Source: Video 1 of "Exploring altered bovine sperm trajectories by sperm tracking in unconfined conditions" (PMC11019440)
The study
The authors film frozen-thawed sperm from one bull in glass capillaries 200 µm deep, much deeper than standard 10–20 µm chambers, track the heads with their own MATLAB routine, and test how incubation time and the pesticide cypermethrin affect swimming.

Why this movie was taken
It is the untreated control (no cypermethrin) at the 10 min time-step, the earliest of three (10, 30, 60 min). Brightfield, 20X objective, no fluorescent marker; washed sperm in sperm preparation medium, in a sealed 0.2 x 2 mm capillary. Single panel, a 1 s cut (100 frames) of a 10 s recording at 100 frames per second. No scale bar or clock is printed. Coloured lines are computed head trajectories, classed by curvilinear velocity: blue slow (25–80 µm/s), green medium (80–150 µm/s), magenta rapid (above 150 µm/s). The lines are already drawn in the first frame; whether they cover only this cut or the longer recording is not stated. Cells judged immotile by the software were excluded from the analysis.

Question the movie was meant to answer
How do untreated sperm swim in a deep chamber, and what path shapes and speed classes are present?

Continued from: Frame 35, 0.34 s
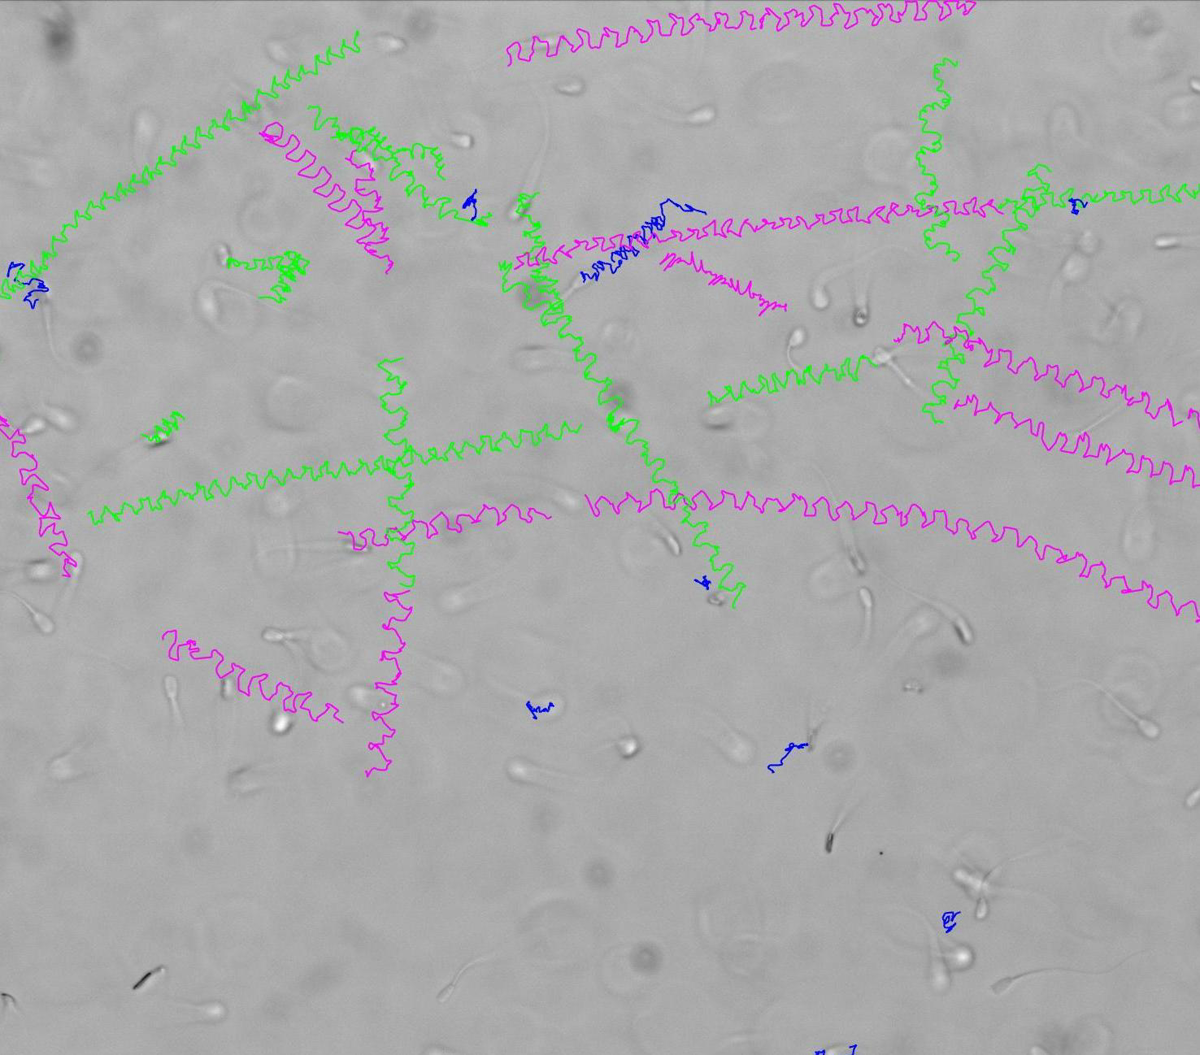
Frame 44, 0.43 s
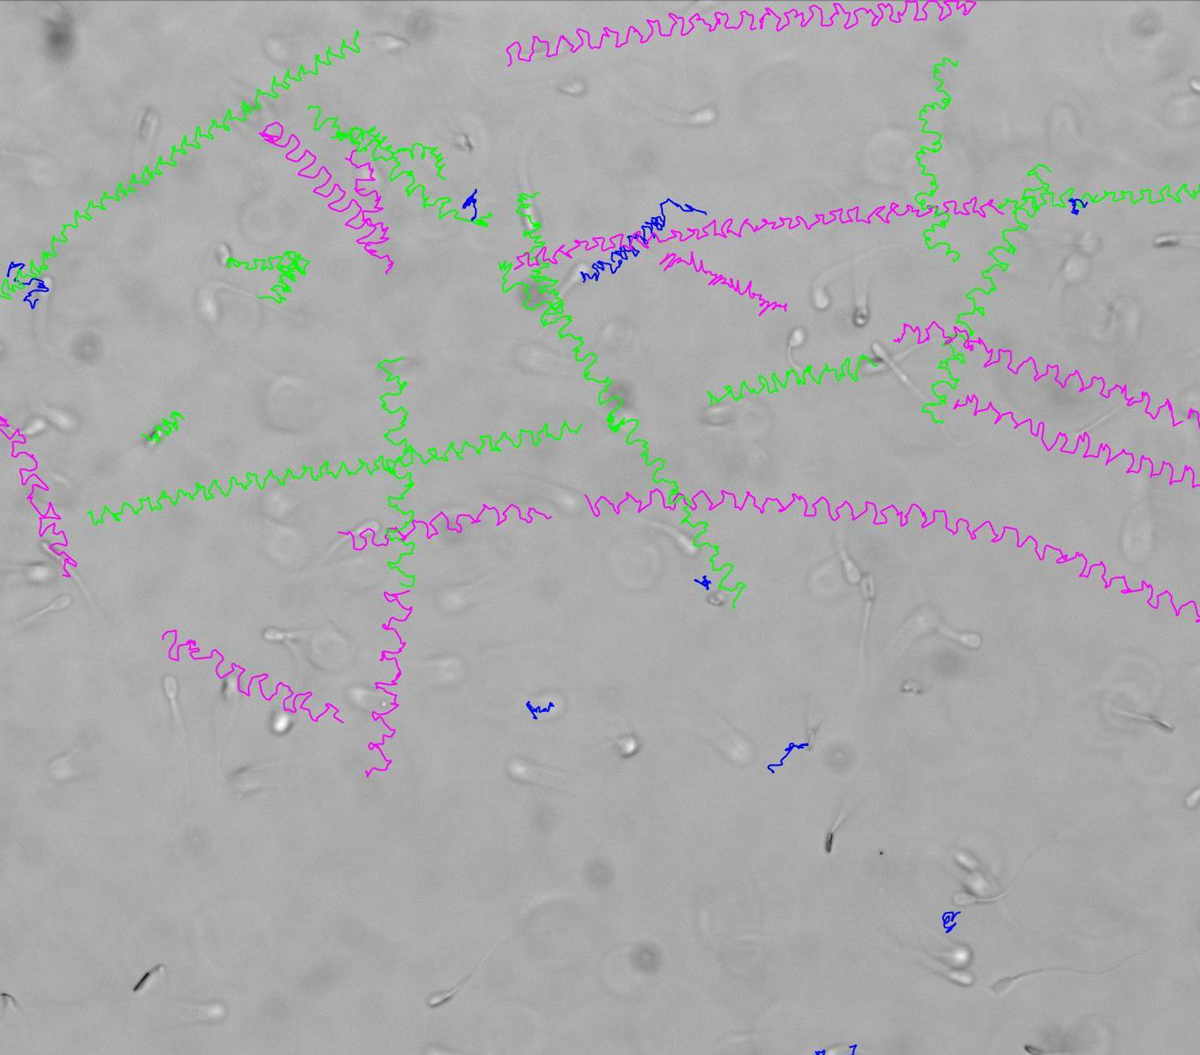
Beating flagella keep flipping the flat heads and swinging them sideways, while most cells gain only a fraction of a head length. Below the right-hand tracks, one sperm is edge-on at 0.34 s, broad from 0.36 to 0.38 s, edge-on again by 0.40–0.42 s, then broad at 0.43 s with its tail newly curved. Its roughly 0.06–0.07 s interval again fits stroke-paced turning, whether rocking or half-turn rolling. Beside it, two sperm swimming toward each other meet head to head by about 0.42 s, or overlap at slightly different depths.

The short-track sperm stays broad after 0.34 s and seems to darken again only at 0.43 s, longer than its previous 0.07 s gap. Timing therefore probably varies within a cell, weakening the earlier inference that the cells have distinct fixed rates.

The left-edge sperm swings its head up along its rapid track, tail trailing, and the upper central sperm edges down its medium track. Lower right, a clustered cell swings through a wide arc without clear escape, perhaps because contact or tethering holds it. The two fixed edge-on cells remain unchanged.

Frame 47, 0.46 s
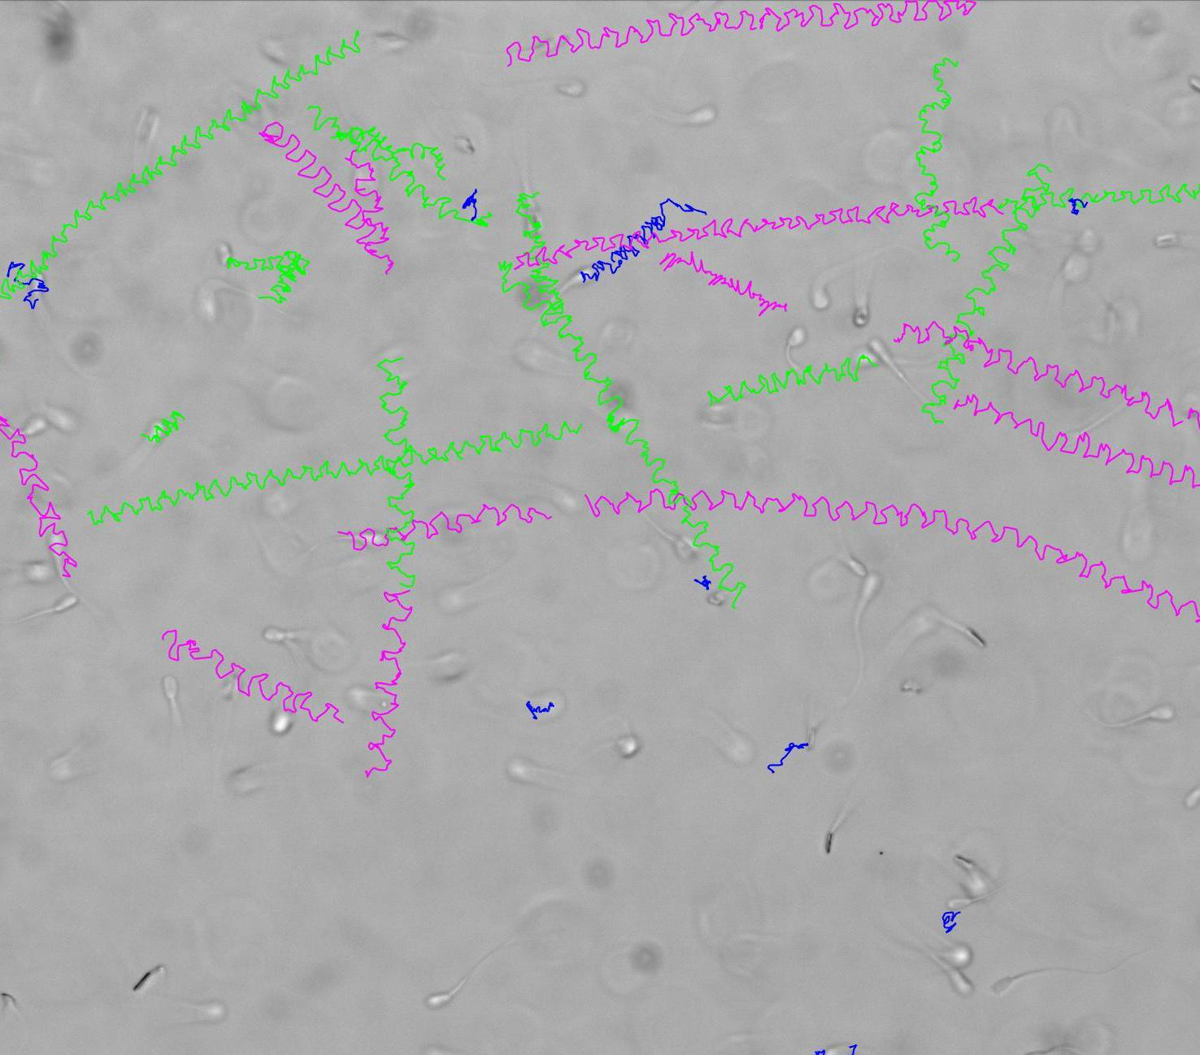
Successive flagellar strokes keep flipping the sperm heads, and each flip takes far less time than the pause between flips. The sperm below the right-hand tracks, broad since 0.43 s, narrows and is dark and edge-on by 0.46 s, about 0.04–0.06 s after its previous edge-on view. This again fits stroke-paced turning. A cell near the right edge does the opposite, going from edge-on to broad by 0.45 s, so the heads remain out of phase.

The short-track sperm is edge-on at 0.43–0.44 s and broad by 0.45 s. Its edge-on views are now about 0.09–0.10 s apart, compared with 0.07 s before, which supports uneven timing within one cell. It could have rocked part-way without reaching edge-on, or stroke timing may vary.

The mid-left sperm shifts only slightly along its rapid track while its tail bends behind it, showing how little each stroke adds to progress. The two fixed edge-on cells remain unchanged.

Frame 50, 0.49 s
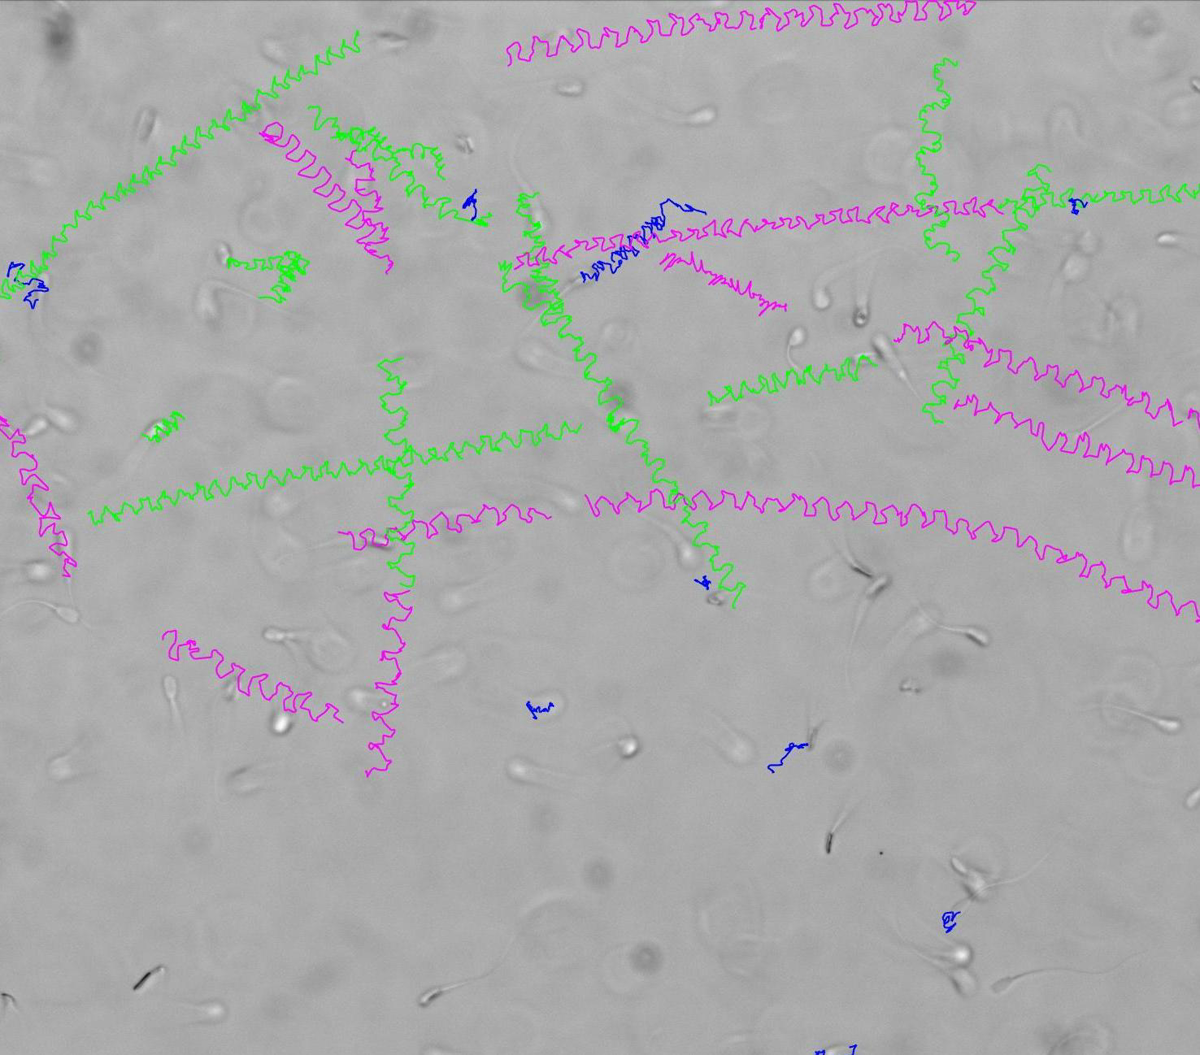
The flagella of several sperm now reverse their sideways sweep, and their heads pivot against them. Near the right edge, a cell's tail swings from below its head to above it while the head tips the other way; the sperm that entered at the left edge does much the same. Its head last tipped fully up at about 0.42 s, 0.17 s after the time before, while its edge-on passes come about 0.08 s apart. One full side-to-side cycle therefore spans about two flips, matching the two rolling events per cycle described in bull sperm (PMC6023239). That strengthens the link between head turning and flagellar strokes, although rolling and rocking remain unresolved.

The sperm below the right-hand tracks stays narrow until about 0.48 s and is only beginning to broaden at 0.49 s. Beside it, the two sperm that met head-on turn edge-on one after the other, by 0.48 and 0.49 s. Their close timing fits contact or fluid coupling, but also chance. The mid-left sperm turns edge-on again on its rapid track with little net advance. The two fixed edge-on cells remain unchanged.

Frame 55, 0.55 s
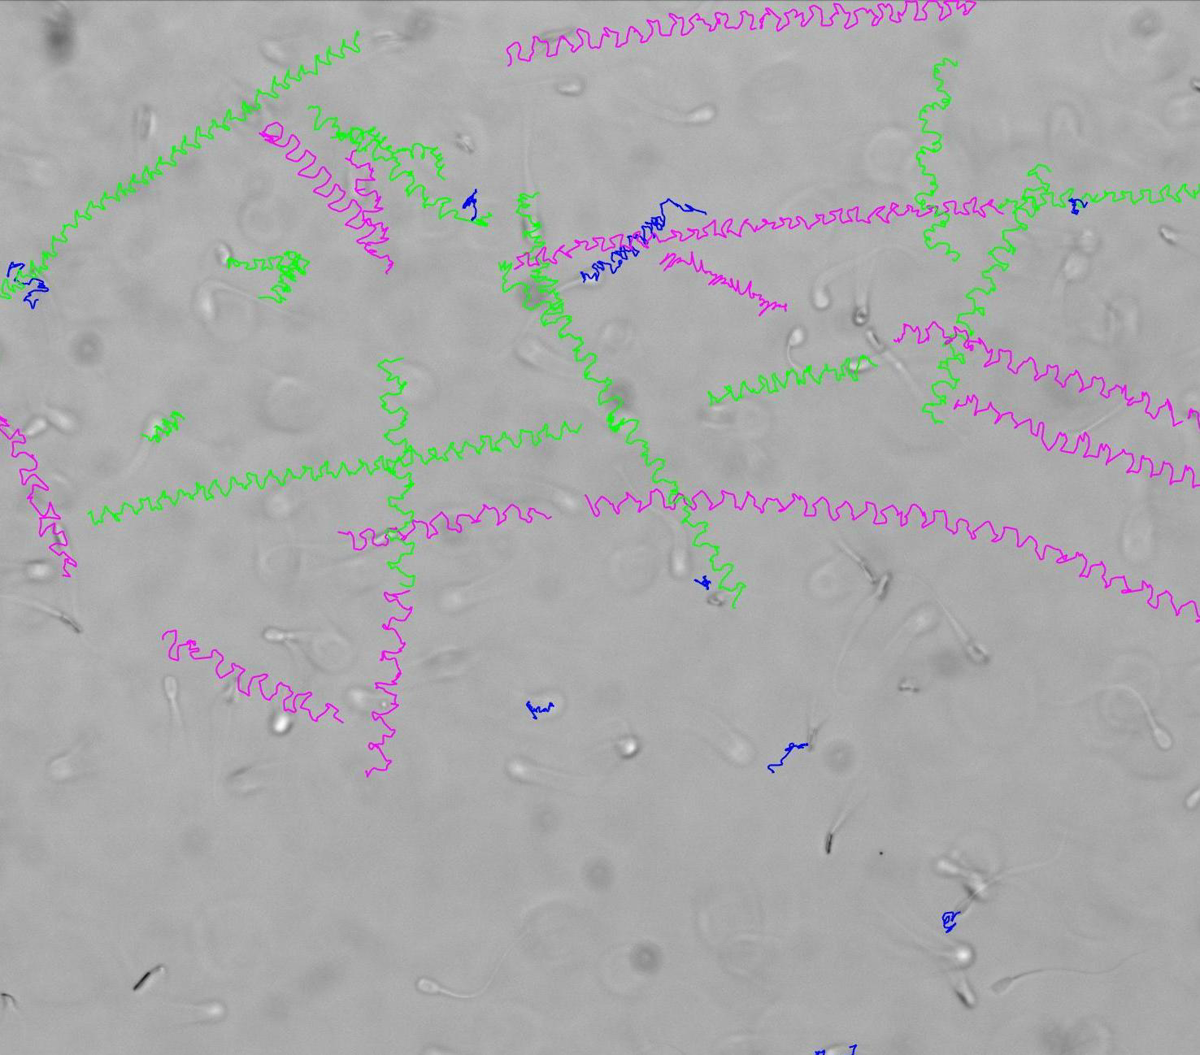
The flagella complete another stroke, and several heads flip and swing with little travel. The two sperm in contact below the right-hand tracks, edge-on around 0.48–0.49 s, are broad by 0.51–0.52 s and edge-on again by 0.53–0.54 s. They keep similar timing over a second turn, about 0.05 s later. The same two also turned edge-on nearly together at about 0.03, 0.10 and 0.15 s, when still several head lengths apart, then fell out of step as they approached. Similar flip rates drifting in and out of phase therefore explain the agreement at least as well as contact or fluid coupling.

Near the lower end of the central medium track, a broad head goes narrow and dark at 0.52–0.53 s, is broad again by 0.54 s, and ends tilted more steeply. Such a quick turn there and back fits a stroke-paced flip, whether half a roll or a rock. Near the right edge, a sperm's tail rises into a wide arch as its head pivots from nearly level to steep, as expected when bending forces on the tail are balanced by head rotation. The two fixed edge-on heads remain unchanged.

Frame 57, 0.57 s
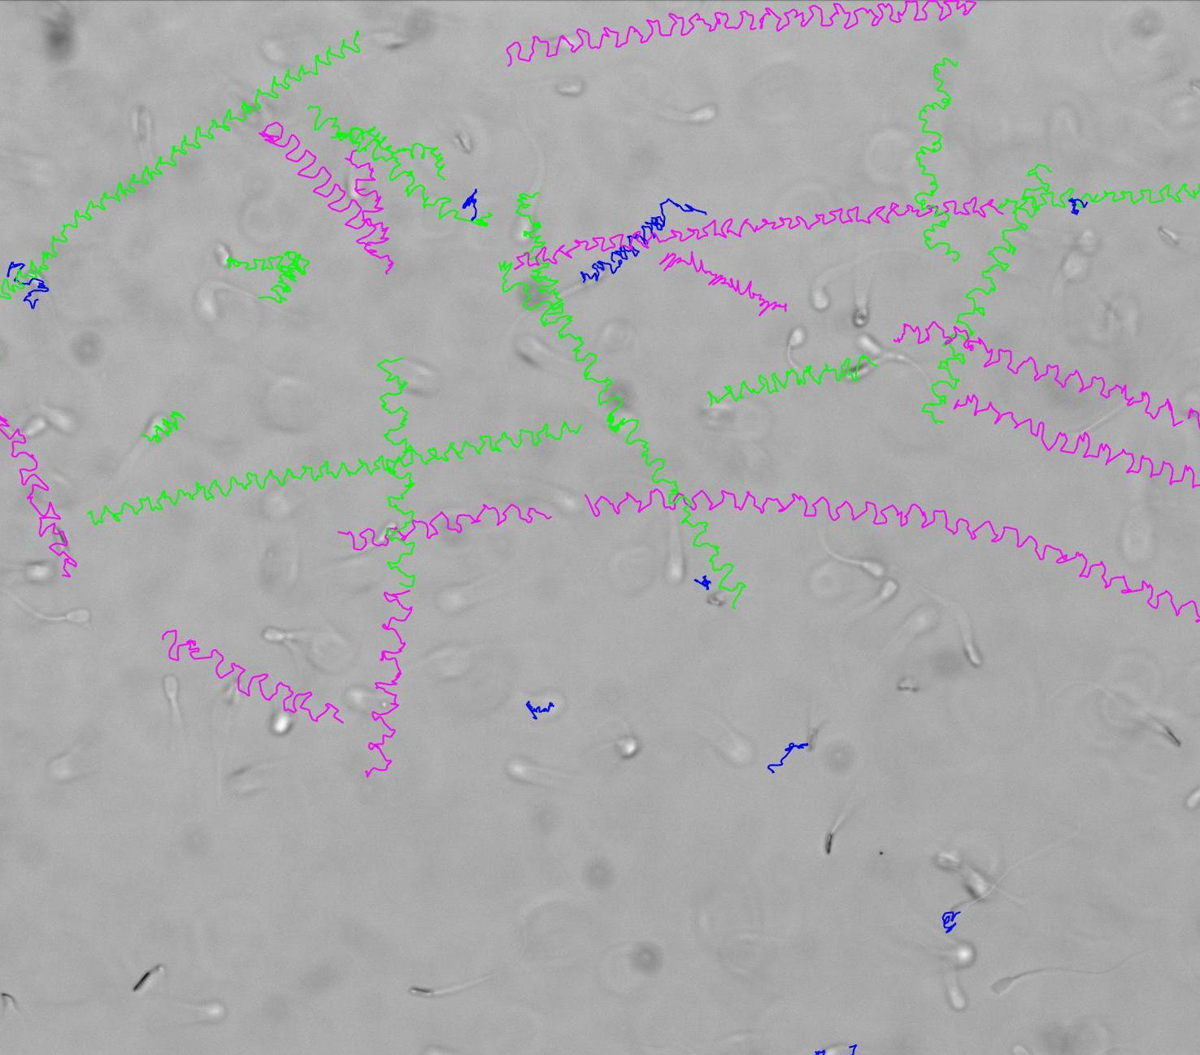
Several sperm flip their flat heads within 0.01–0.02 s, and head profile changes together with tail shape. The sperm near the bottom stays broad with a curved tail to 0.56 s, then is edge-on with a much straighter-looking tail by 0.57 s; the right-edge cell changes the same way, its arched tail now straight. In reverse, the left-edge sperm and one of the neighbours above the right-hand rapid tracks go from edge-on to broad, the neighbour's straight tail becoming curved. This suggests that head and tail turn as a unit, with the bending plane seen from the side when the head is edge-on, so rolling or rocking would involve the whole cell. Real straightening of the tail during the stroke could look similar.

The pair below the right-hand tracks broadens again, the lower head by 0.56 s and the upper by 0.57 s. Their heads now appear slightly apart, which argues against firm attachment but leaves fluid coupling possible. The two fixed edge-on heads remain unchanged.

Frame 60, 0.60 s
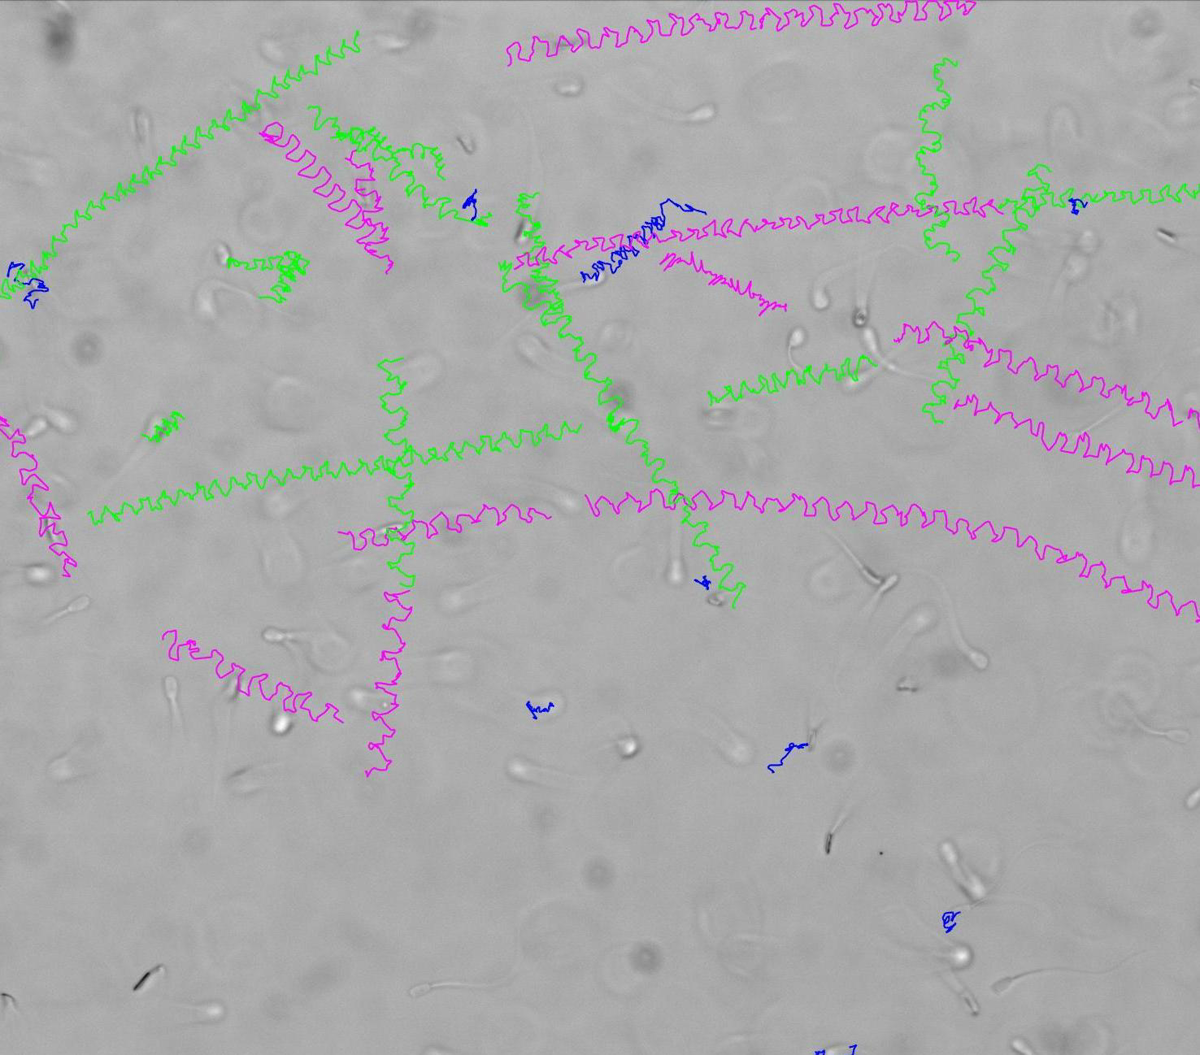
The flagella finish the turn begun in the last interval, and head and tail again change together. The sperm near the bottom goes from edge-on with a straight-looking tail to broad with a curved tail by 0.58 s and stays that way, and the right-edge cell does the same more slowly, by about 0.60 s. This supports the whole cell turning as a unit, though a change in tail shape during the stroke could still contribute.

Near the lower end of the central medium track, a sperm is edge-on only around 0.58 s and broad on either side, about 0.05–0.06 s after its previous flip. Its quick flip and long pause have now repeated with little net travel, again fitting stroke-paced turning, by rolling or rocking.

In the pair below the right-hand tracks, the lower sperm turns edge-on at about 0.58–0.59 s and the upper follows by 0.60 s with a straight tail, as the lower is already broadening. They are thus still close in timing but not locked, with the lower now slightly ahead, as two similar rates drifting past each other would give; a loose coupling with a short lag would look the same. The two fixed edge-on heads remain unchanged.

